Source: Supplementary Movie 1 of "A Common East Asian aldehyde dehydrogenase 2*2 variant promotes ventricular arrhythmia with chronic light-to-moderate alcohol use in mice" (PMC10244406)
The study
The authors ask whether the East Asian ALDH2*2 variant, which encodes an inactive aldehyde dehydrogenase, changes the heart's electrical behaviour under chronic light-to-moderate alcohol. They compare wild-type and homozygous ALDH2*2 knock-in male C57BL/6 mice, fed a normal or a 4% ethanol liquid diet for 7 weeks.

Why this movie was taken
It is the example from the ethanol-fed knock-in group; three companion movies show the other groups. The heart was removed, Langendorff-perfused at 36–38 °C, stained with the voltage-sensitive dye Di-4-ANEPPS, and given blebbistatin to reduce motion. Vulnerability to arrhythmia was tested by programmed electrical stimulation (burst pacing, 20 Hz for 10 s, ten cycles). One field shows the ventricular surface; colours derive from the optical membrane-potential signal, but the colour scale is not stated. The camera recorded 1000 frames per second; playback speed, scale and the moment relative to pacing are not given, and many movie frames are repeats.

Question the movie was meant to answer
How does electrical activity spread over the ventricular surface in this group when tested with programmed stimulation?

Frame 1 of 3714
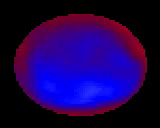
The tissue is the ventricular wall of an isolated mouse heart, a sheet of myocytes joined end to end by gap junctions. Normally, sodium channels depolarise each cell, current passes to its neighbours, and potassium currents repolarise it. In healthy mouse ventricle a wave typically crosses the surface in around ten milliseconds and dies out, because the tissue behind it is refractory. Di-4-ANEPPS in the membranes reports voltage, while blebbistatin restrains myosin so that electrical activity continues with little movement. Pacing at 20 Hz leaves only 50 ms between beats, so regions that recover or conduct unevenly may block a wave and let it turn back as re-entry. This animal lacked working ALDH2, which clears acetaldehyde and reactive lipid aldehydes, and drank ethanol; aldehyde damage to ion channels or coupling is a plausible route to such unevenness.

At this moment, most of the wall is probably at or near rest. In the two companion movies of normal-diet hearts, the myocytes sit at this same sign between beats, leave it abruptly and drift back slowly, as an action potential does. The signal is deepest toward one side of the ventricular face and grades through the centre to a different rim; that gradient may reflect uneven dye or optics, and the rim may be partly an edge effect. No wave direction or arrhythmia can be identified yet.

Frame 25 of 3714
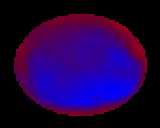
The ventricular myocytes are probably starting to depolarise, region by region rather than all together. The broad area that sat near the resting sign loses it first through the centre and along one flank, while myocytes toward the opposite flank largely keep it. A small patch higher on that opposite flank holds or slightly strengthens, so a uniform baseline drift cannot be the whole explanation. The rim barely changes, which supports reading it mostly as an edge effect.

A wave that reaches the centre and one flank before the other would produce this, each cell's sodium current bringing its neighbours to threshold. The polarity is borrowed from companion hearts, where cells leave this sign quickly and return slowly, so repolarisation is the less likely reading. The soft borders don't decide it, since light from deeper cells and smoothing could blur a sharp front. Only one intermediate picture follows a run of unchanged frames, so no conduction speed can be read. Nothing yet shows a wave turning back.

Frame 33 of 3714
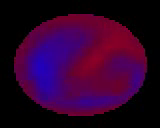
The ventricular myocytes swing almost together to the opposite side of the voltage signal, probably the depolarised side, then leave it unevenly. An oblique strip through the centre shifts least at first, then stands out as its neighbours turn back. The flank that swung hardest reverses most, coming close to its opening level, while the far margin reverses more weakly. The strip therefore runs out of phase with the tissue on both sides, probably because its cells activate later, repolarise later, or both. Such a gradient in recovery can favour block, but neither block nor a wave circling back is visible.

The surface flips in a single displayed picture, and most of the return occupies the next, so intermediate stages are missing and neither direction nor speed can be read. A sodium-driven upstroke followed by patchy repolarisation fits best. In the normal-diet companion hearts the same upstroke is followed by a decay spread over many pictures, so either recovery is faster here or the pictures are taken further apart. A motion or pacing artefact could add to the shared swing. The rim is not as static as I said: it briefly shifts opposite to the interior, which still fits an edge or processing effect.

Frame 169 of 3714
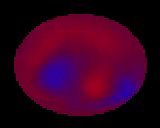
The ventricular myocytes no longer act as one sheet: patches of wall in opposite phases of the voltage cycle coexist, and the boundary between them keeps moving. The flank that led the earlier swing reverses at nearly every displayed picture, several times in a broad, strong swing covering much of that side, and ends as a compact patch. The rest of the wall takes the other sign, first across an oblique boundary, then as an arc bent around the flank, then as an oblique band again. Another patch of the flank's sign sits near the opposite margin at the end, with oppositely shifted cells between them. Unlike the hearts in the normal-diet companion movies, the wall as a whole does not fall back to its opening level between swings, so there is no shared rest.

Shifting curved boundaries without a common pause would fit re-entry or several wavelets meeting recovering tissue, as in ventricular tachycardia or fibrillation. The rhythm is sampled only about twice per apparent cycle, and a faster one could look the same, so a front cannot be followed and its direction cannot be known. Variable capture of burst pacing remains possible. Re-entry is therefore probable rather than shown, and aldehyde injury as its cause is untested here.

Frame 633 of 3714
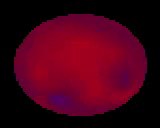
The ventricular myocytes change from irregular activity to a repeating pattern within this interval. At first the arrangement keeps being rebuilt: a central mass is bordered by an arc of oppositely shifted cells, the arc moves and breaks, and a curved band bends around a centre of the other sign, as a wavefront skirting recovering tissue would, though I cannot follow it turning. Past the middle of the interval, after a few pictures of broken patches (about frames 449 to 491), a large mass on one flank and cells near the opposite lower margin begin to alternate in opposite phase, and the same few arrangements return again and again until the end.

The final picture, with most of the interior at one sign and two weak opposed pockets, is one stage of that cycle. Wavelets have probably given way to one dominant wave path, as when fibrillation-like activity organises into tachycardia; a change in how paced beats are captured would look similar. The cycle takes about 2.6 displayed pictures, up from about two before, but sampling this sparse could alias a faster rhythm, so this does not show that the heart slowed. Motion at the margin could exaggerate the swings there.

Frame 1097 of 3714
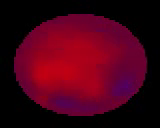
The ventricular myocytes keep repeating one spatial order within their swings. Much of the central wall and one flank reverses, and the same mass then swings back strongly while cells along the opposite lower margin take the other sign. Most of the interior then shares one sign again, with two opposed pockets close to where they lay before, though the lower one is more drawn out.

The regions do not simply flip between two states. Over many cycles, timing shifts steadily across the wall: the lower pocket is about a sixth of a cycle off the main flank mass on one side, the upper wall about an eighth on the other, and the flank pocket near the opposite lower margin close to half a cycle. That gradient is what a wave crossing the surface by the same route each cycle would leave, and the pockets are the two ends of its visible path. Which end comes first cannot be told, because sampling at about 2.6 pictures per cycle can reverse the apparent direction. Organised tachycardia would fit, and so would paced beats conducting unevenly. The path spans more than half a cycle but no complete circuit is visible, so re-entry remains only one possibility.

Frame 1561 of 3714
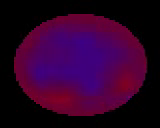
The ventricular myocytes keep cycling through the same few regional patterns, and the wall now shows nearly the mirror image of its earlier state: the interior has reversed sign, and the two opposed pockets have reversed with it, close to where they were. In between, a large mass on one flank swings back and forth while cells near the opposite lower margin usually take the other sign. That arrangement recurs in every few pictures, with modest changes in strength.

Pockets that stay in place through opposite phases mean that regional timing offsets persist from beat to beat, probably because a wave repeatedly takes a similar path and reaches or leaves those cells at a fixed delay. Such stability favours organised tachycardia or unevenly conducted paced beats over fibrillation. Residual motion could also produce fixed opposed patches near the margin, but it would not easily explain the graded shift in timing across the interior. No front can be followed around a circuit, so re-entry remains unproven.

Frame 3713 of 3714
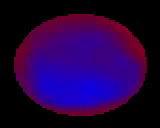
The ventricular myocytes hold the same organised rhythm through the rest of the recorded activity. The flank mass and the pocket near the opposite lower margin go on alternating in nearly opposite phase, the upper wall and the lower pocket keep their offsets, and the interior with its two opposed pockets reappears in both signs up to the last pictures (about frame 3697). The cycle still takes about 2.6 displayed pictures, with only small drifts. A wave path this stable fits sustained tachycardia or regular capture of a stimulus better than wandering wavelets, and nothing shows it slowing, breaking up or stopping.

The large shared state at the very end is probably not a beat. The whole field goes blank, including its outline, and the picture that follows repeats the opening one almost exactly, so the playback has most likely restarted. It therefore says nothing about termination of the arrhythmia, or about the pockets losing their delay. Throughout the arrhythmia the wall never returned to that opening level all together, whereas the hearts in the normal-diet companion movies rest between beats. The movie supports sustained, regionally uneven activity; re-entry, and aldehyde injury as its cause, remain unproven.

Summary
Ventricular myocytes pass depolarising current through gap junctions, and potassium currents then restore excitability; in healthy mouse hearts a wave sweeps the wall and dies against refractory tissue. Here most of the wall probably began near rest (frame 1), judging by companion hearts that hold this sign between beats. By frame 33 the surface had swung over together and partly returned, leaving an oblique central band out of phase with both sides. Oppositely phased patches with moving, curved boundaries then alternated at nearly every displayed picture (frames 33 to about 449). Around frames 449 to 500 the activity organised: a flank mass and a pocket near the opposite lower margin alternated in nearly opposite phase, and the same few patterns recurred about every 2.6 pictures to about frame 3697, as at frames 633, 1097 and 1561. The field then went blank and the opening picture returned, most likely because playback restarted. Playback speed is unknown, so frame numbers cannot be converted to milliseconds.

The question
The movie answers partly. Activity does not cross the ventricular surface as one shared beat followed by rest: regions occupy opposite phases, and after the first swing the wall never returns to its opening level all together. An irregular, fibrillation-like phase gives way to a stable pattern in which timing shifts gradually across the wall by more than half a cycle, as one wave repeating its path would produce. In the companion normal-diet hearts the whole surface depolarises and rests between beats, and in the ethanol-fed wild-type heart the surface swings largely in step. The authors label this movie re-entrant, and the pattern fits, but no front can be followed around a circuit, and regularly paced beats conducting unevenly are not excluded. With only two to three pictures per apparent cycle, wave direction, speed and true rate stay open. One heart cannot show an effect of genotype or ethanol.

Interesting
First, irregular activity organises into one repeating pattern (about frames 449 to 500). A single re-entrant path may have captured the wall, or pacing capture may have become regular. Confidence in the change is high, in its cause low. The pacing record and full-rate phase maps would separate these.

Second, the two pockets keep their timing for the rest of the arrhythmia: the flank pocket is about half a cycle from the main mass, the lower pocket about a sixth of a cycle on the other side, with intermediate tissue graded between. They probably mark the two ends of the visible wave path. Early in the organised phase, timing nearly closes a loop around a point at the lower margin, where the signal is very weak, so a pivot there is only a guess. Confidence in the offsets is high, in a pivot low. Mapping the opposite surface, with motion tracking, would test it.

Third, slow conduction could make room for such a path. In mice given much heavier alcohol, ventricular conduction fell from about 60 to 40 cm/s, connexin43 was disorganised and tachyarrhythmia was commoner [PMC3213039]. Whether that happened here is untested; activation maps at slow pacing and connexin43 and fibrosis staining, compared across all four groups, would tell.

